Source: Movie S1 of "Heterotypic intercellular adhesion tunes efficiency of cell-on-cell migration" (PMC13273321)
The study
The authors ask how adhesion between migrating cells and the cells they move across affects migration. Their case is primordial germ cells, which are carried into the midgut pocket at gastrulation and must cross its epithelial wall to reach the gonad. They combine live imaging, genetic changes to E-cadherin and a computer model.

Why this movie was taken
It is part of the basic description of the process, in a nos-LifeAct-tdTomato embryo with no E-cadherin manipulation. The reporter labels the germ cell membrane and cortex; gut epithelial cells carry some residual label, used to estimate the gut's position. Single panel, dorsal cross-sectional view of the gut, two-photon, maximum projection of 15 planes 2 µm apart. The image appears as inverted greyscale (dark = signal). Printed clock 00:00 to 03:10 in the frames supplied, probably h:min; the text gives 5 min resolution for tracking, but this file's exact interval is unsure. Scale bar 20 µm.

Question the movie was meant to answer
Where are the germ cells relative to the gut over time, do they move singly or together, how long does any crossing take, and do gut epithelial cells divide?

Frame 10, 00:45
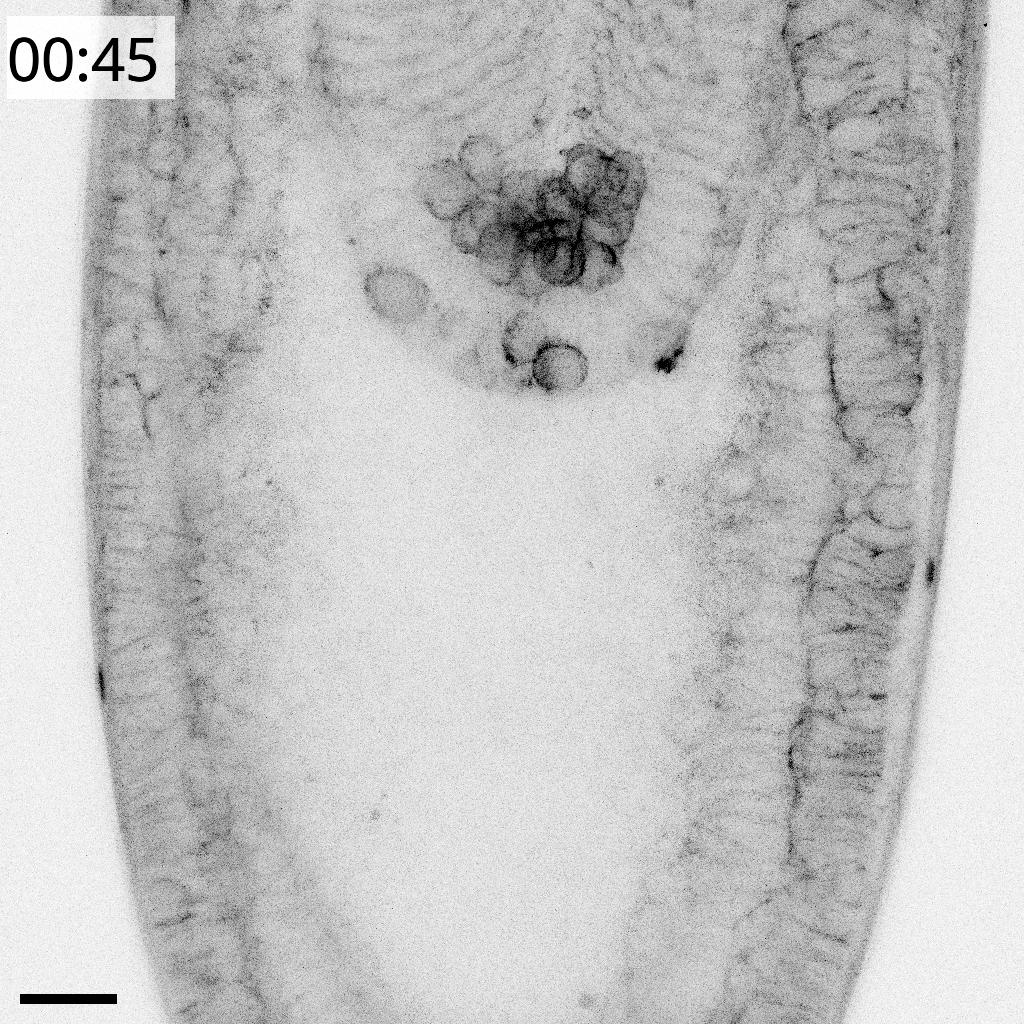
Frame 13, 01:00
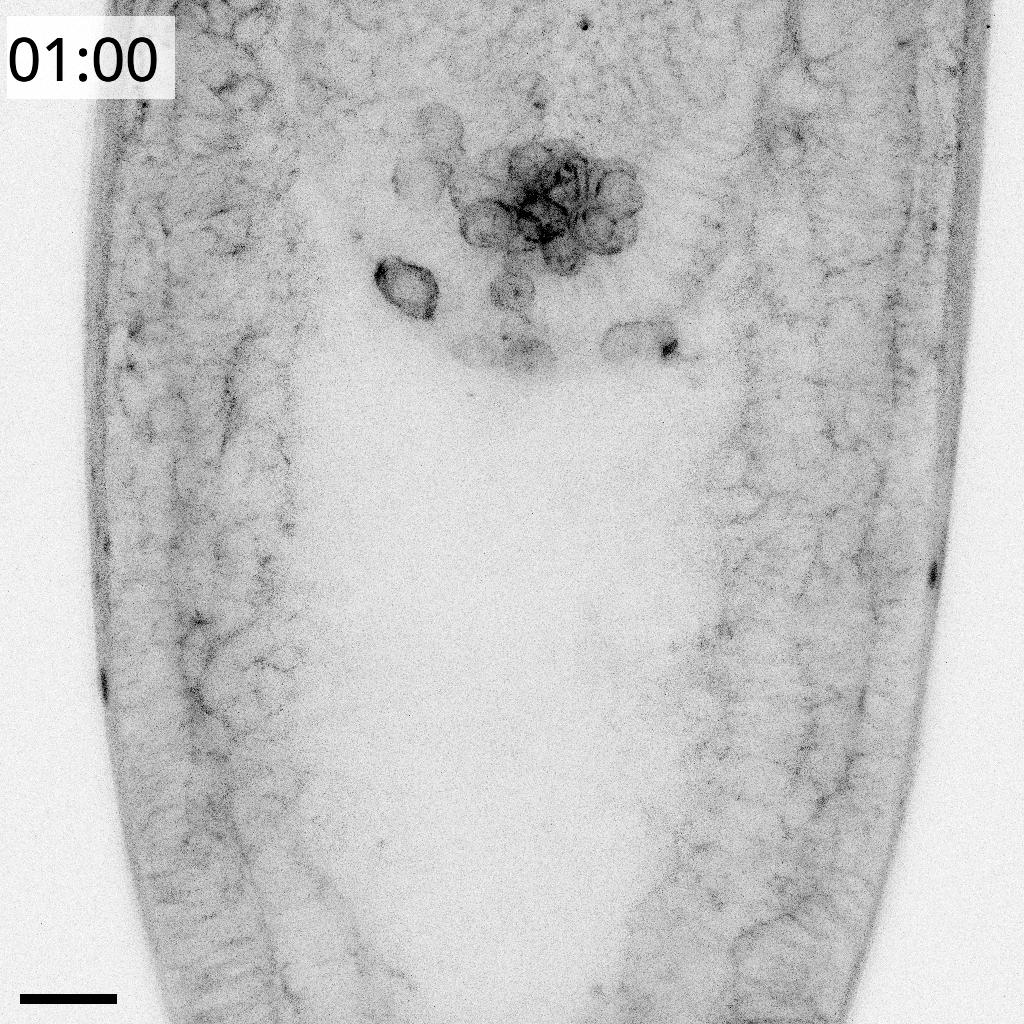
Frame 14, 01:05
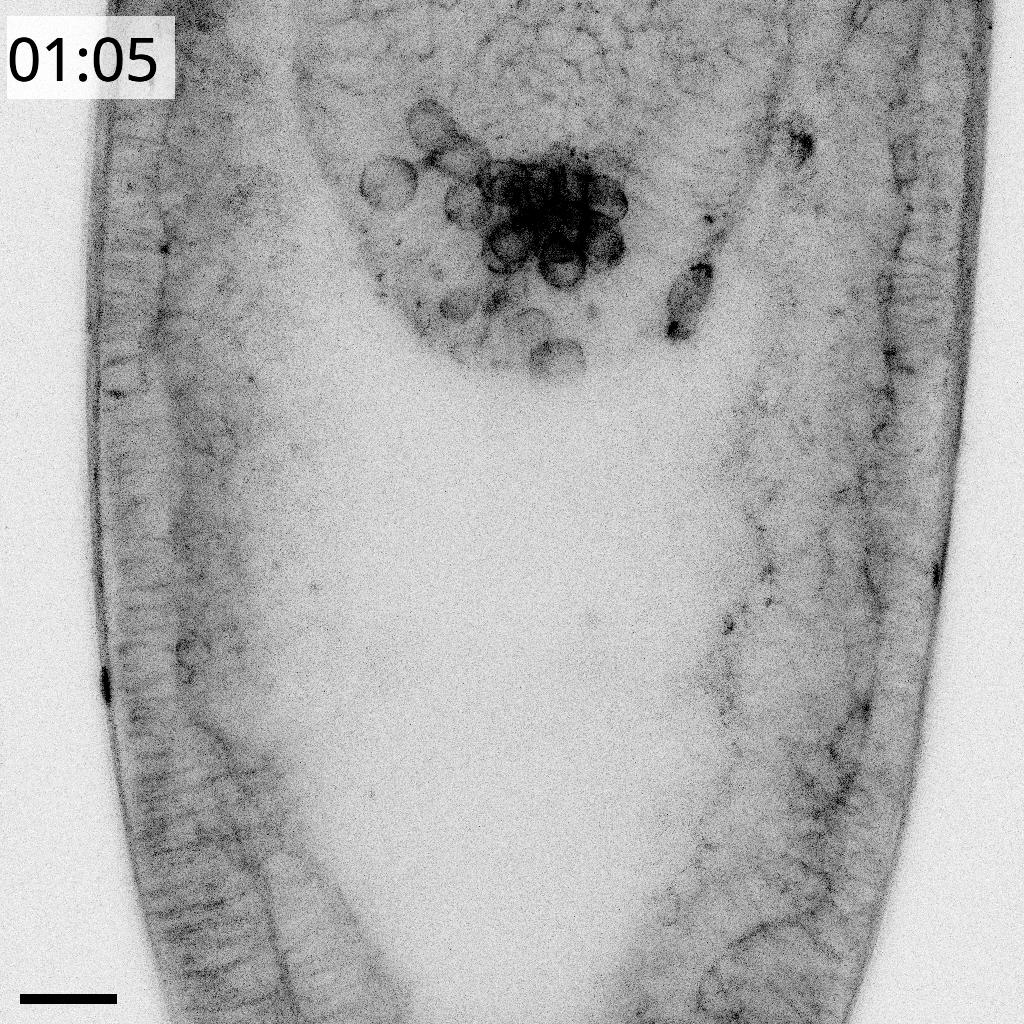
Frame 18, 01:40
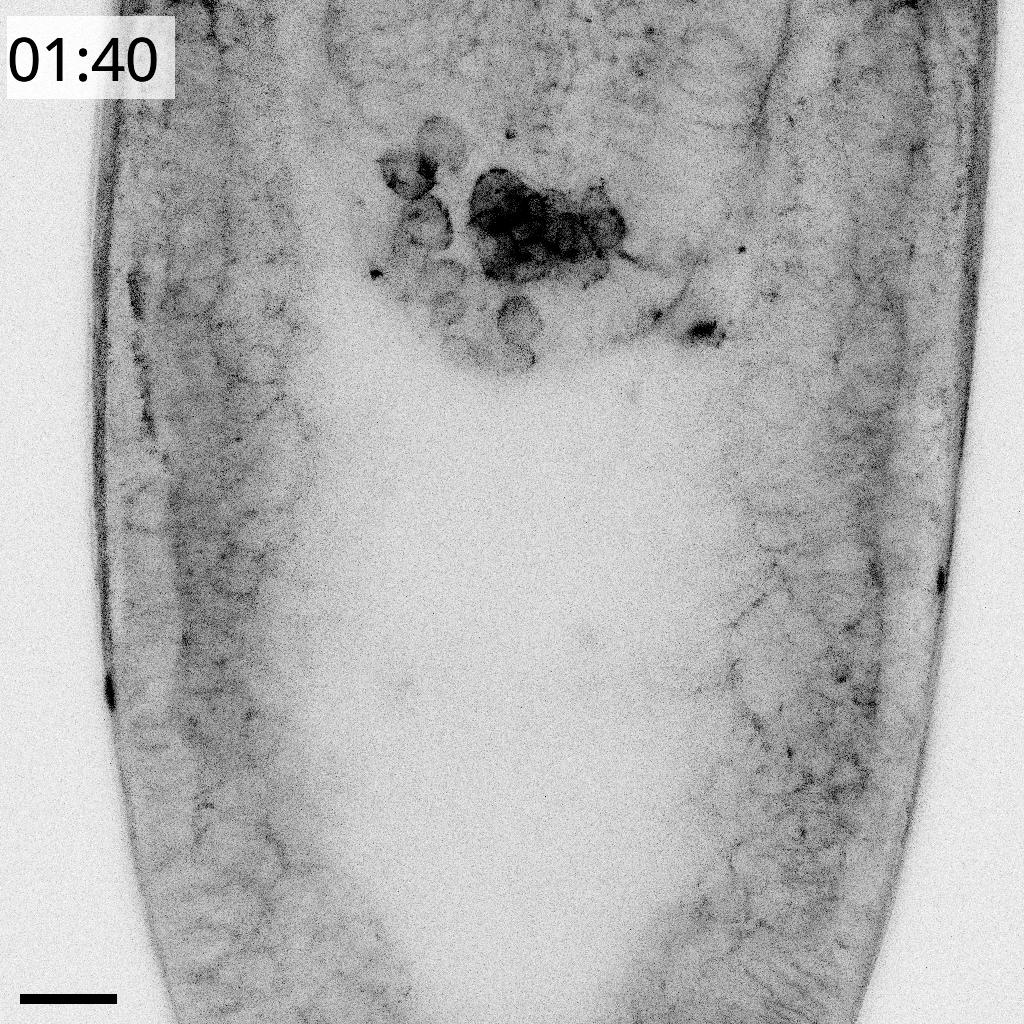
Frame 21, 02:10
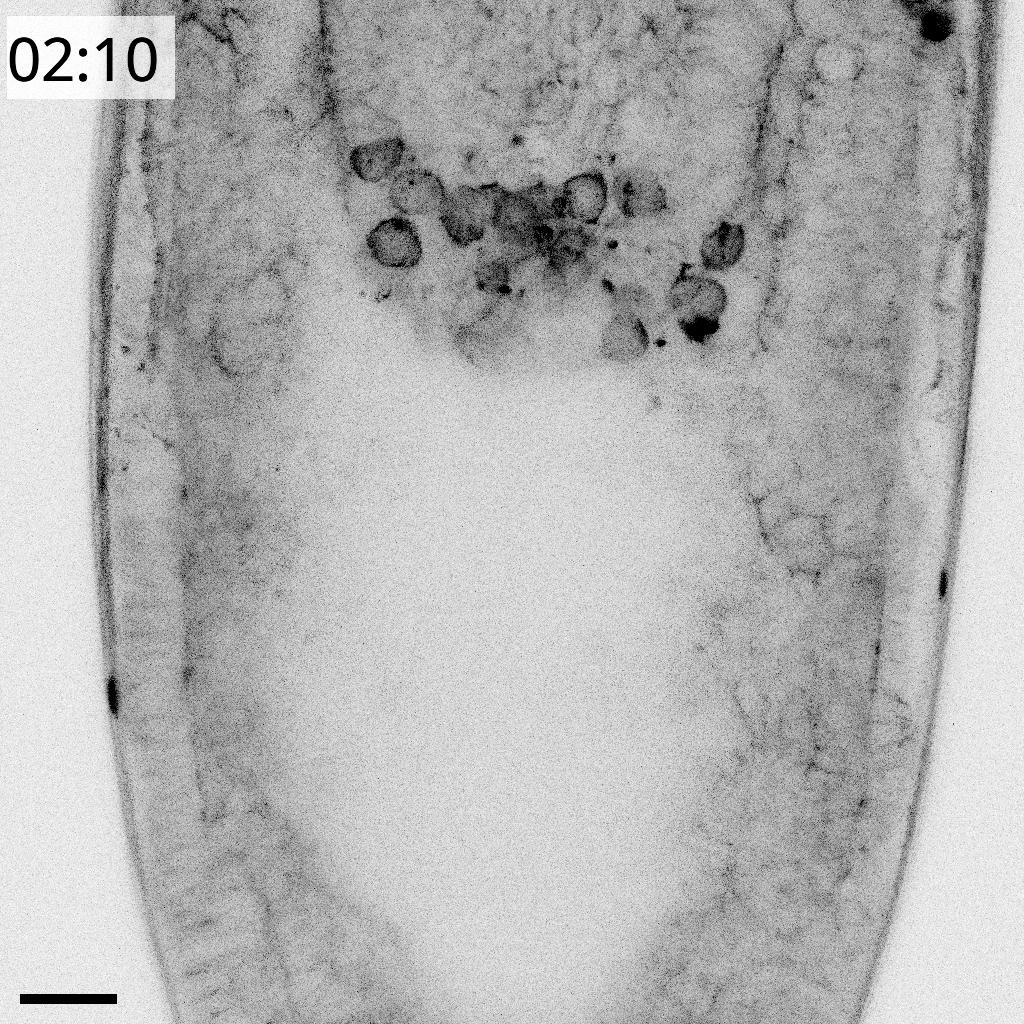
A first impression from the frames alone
An isolated cell becomes LifeAct-rich, disappears, and small dense specks remain near where its dense end was. Seen: the cell is pale at 00:45, has a dense cortical ring at 00:55, and is diamond-shaped with two dense ends at 01:00. It is gone at 01:05. From 01:10 small specks mark the nearby basal edge, and one is clear at 01:20, 01:30 and 01:40. Known: earlier work saw contracted germ cell rears snap off, but inside the gut cavity. Inference: a cell may shed part of its cortex at the basal edge when it leaves. The patch already present at 00:00 on the other flank might then be the footprint of an earlier leaver. Alternatives are a depth shift of the cell, unrelated debris, or brighter recording after 01:05 revealing an older speck.

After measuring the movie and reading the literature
Bright cell vanishes when recording changes; shedding unproven
One isolated cell brightens and then disappears exactly when the recording changes, and small dark specks were already on that gut edge, so this movie cannot show that the cell shed a piece of itself, although one speck does lie where its dense end was.

The deciding test, following the cell's dense end through the z-stack between 01:00 and 01:05, cannot be run on a projection. What follows concerns one cell in one embryo.

The first half of the observation is there. An isolated cell on the left flank is pale at 00:45, mottled at 00:50, ringed by dense LifeAct at 00:55 and biconical with two dense ends at 01:00; at 01:05 it is gone. Its gain-corrected signal rises from 44 to 104 and falls to 40.

The loss coincides with the only step in recording brightness: background and yolk darken and noise rises about 1.4-fold. Gut patterns correlate less across that step than across any earlier one after alignment (0.17 against 0.26-0.42), but the cluster hardly differs from the preceding steps, and other steps have similarly low unaligned values. A depth change is therefore suggested, not shown. A hazy patch at the site at 01:20-01:30, no brighter than a neighbouring wall site, and a dense-cortex cell there at 01:50 could be the same cell or another.

The specks are real, far above the yolk control. Specks that look separate from cells were on this edge at 00:15, 00:40, 00:45 and 00:55, so specks here do not require the departure. No single one is continuous: peaks are weak at 00:25-00:35, and bright peaks are somewhat commoner afterwards (5 of 6 frames, against 5 of 10 before).

Two measurements favour shedding. A speck at 01:05 lies about 0.5 µm from where the dense end was, and at 01:40 a speck there is about as bright as that end. Against it, the 01:05 speck has less than half of the end's signal and the signal grows over 35 minutes, the opposite of a decaying fragment, though changing depth could mask this. No neck or leaving cell is seen. I put shedding at 15%.

The right-flank patch touches a cell in much of the movie and need not be a footprint. Neither testable companion movie shows clear basal shedding (0 of 2); S3 has one candidate tip detachment on an unknown side of the gut.

The parts of the paper read, with Fig. 1 and the SI text, do not report specks or shedding. The nearest known result is that these germ cells snap off contracted rears inside the gut cavity (PMC7479147). Only a basal site would be new, and this movie does not establish it.

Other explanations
1. The cell leaves and sheds its dense end at the basal edge: about 15%. For: position match at frames 14 and 18, and flux match at frame 18. Against: frame-14 flux is 2774 against 6356-8194, then rises to 6922 over 35 min, whereas a left fragment should start brightest (a depth change could mask this); other specks predate the event; no neck or outgoing cell is seen.
2. The speck is the dense tip of another cell, partly below the slab (counted within the best explanation). For: haze touching it at frames 16-17. Against: it looks isolated at frame 18.
3. Brighter recording alone revealed an older speck: about 10%. For: older specks exist. Against: the rise survives the 1.38 gain correction, and no speck is continuous.
4. Rounding for division: under 5%. No furrow or daughters; the paper reports no midgut epithelial divisions. Frames are 5 min apart, so a quick division out of plane is not excluded.
5. The right-flank patch as an older footprint: not supported. It is beside or on a cell in frames 8-17; its origin before 00:00 cannot be tested.
The remainder is unassigned.

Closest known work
Nearest opened: PMC7479147 (by keyword). Same lineage and Lifeact-tdTomato reporter; the contracted posterior cortex forms bright foci that enter tails or are snapped off and left in the endoderm cavity. Same: LifeAct-rich pieces left by wild-type germ cells. Differs: luminal side. All that would be new here is a basal site, which is not shown.
PMC9473612 (opened by keyword): cortical actin flow drives these cells; constitutively active RhoA gives a bright homogeneous cortex. No shedding in passages read.
PMC4542285 (opened by keyword): vesicles apparently budding from germ cells in Neurl4 mutants, including at stage 10; mutant, Vasa stain.
PMC13694715 (opened by keyword): neutrophil fragments and retained uropods in GPR84-deficient mice, adherent tails in Tre1-deficient fly hemocytes; nearest analogue for a basal footprint, other cell types.
PMC10431918 (not opened): CD31 and uropod detachment of extravasating neutrophils.

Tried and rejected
Isolated-speck detection gave no continuous track from cell end to speck. Frame correlation as a refocus test was inconclusive. The haze was not brighter than a neighbouring wall site. S2 speck (67,264), frame 8 on: about 6 µm from its neighbour, no neck at frame 7. S3 frames 9-11: tip narrows, then a separate speck, so a detachment could be visible at 5-min intervals, but depth and gut side are unknown. S4/S5 lack the reporter.

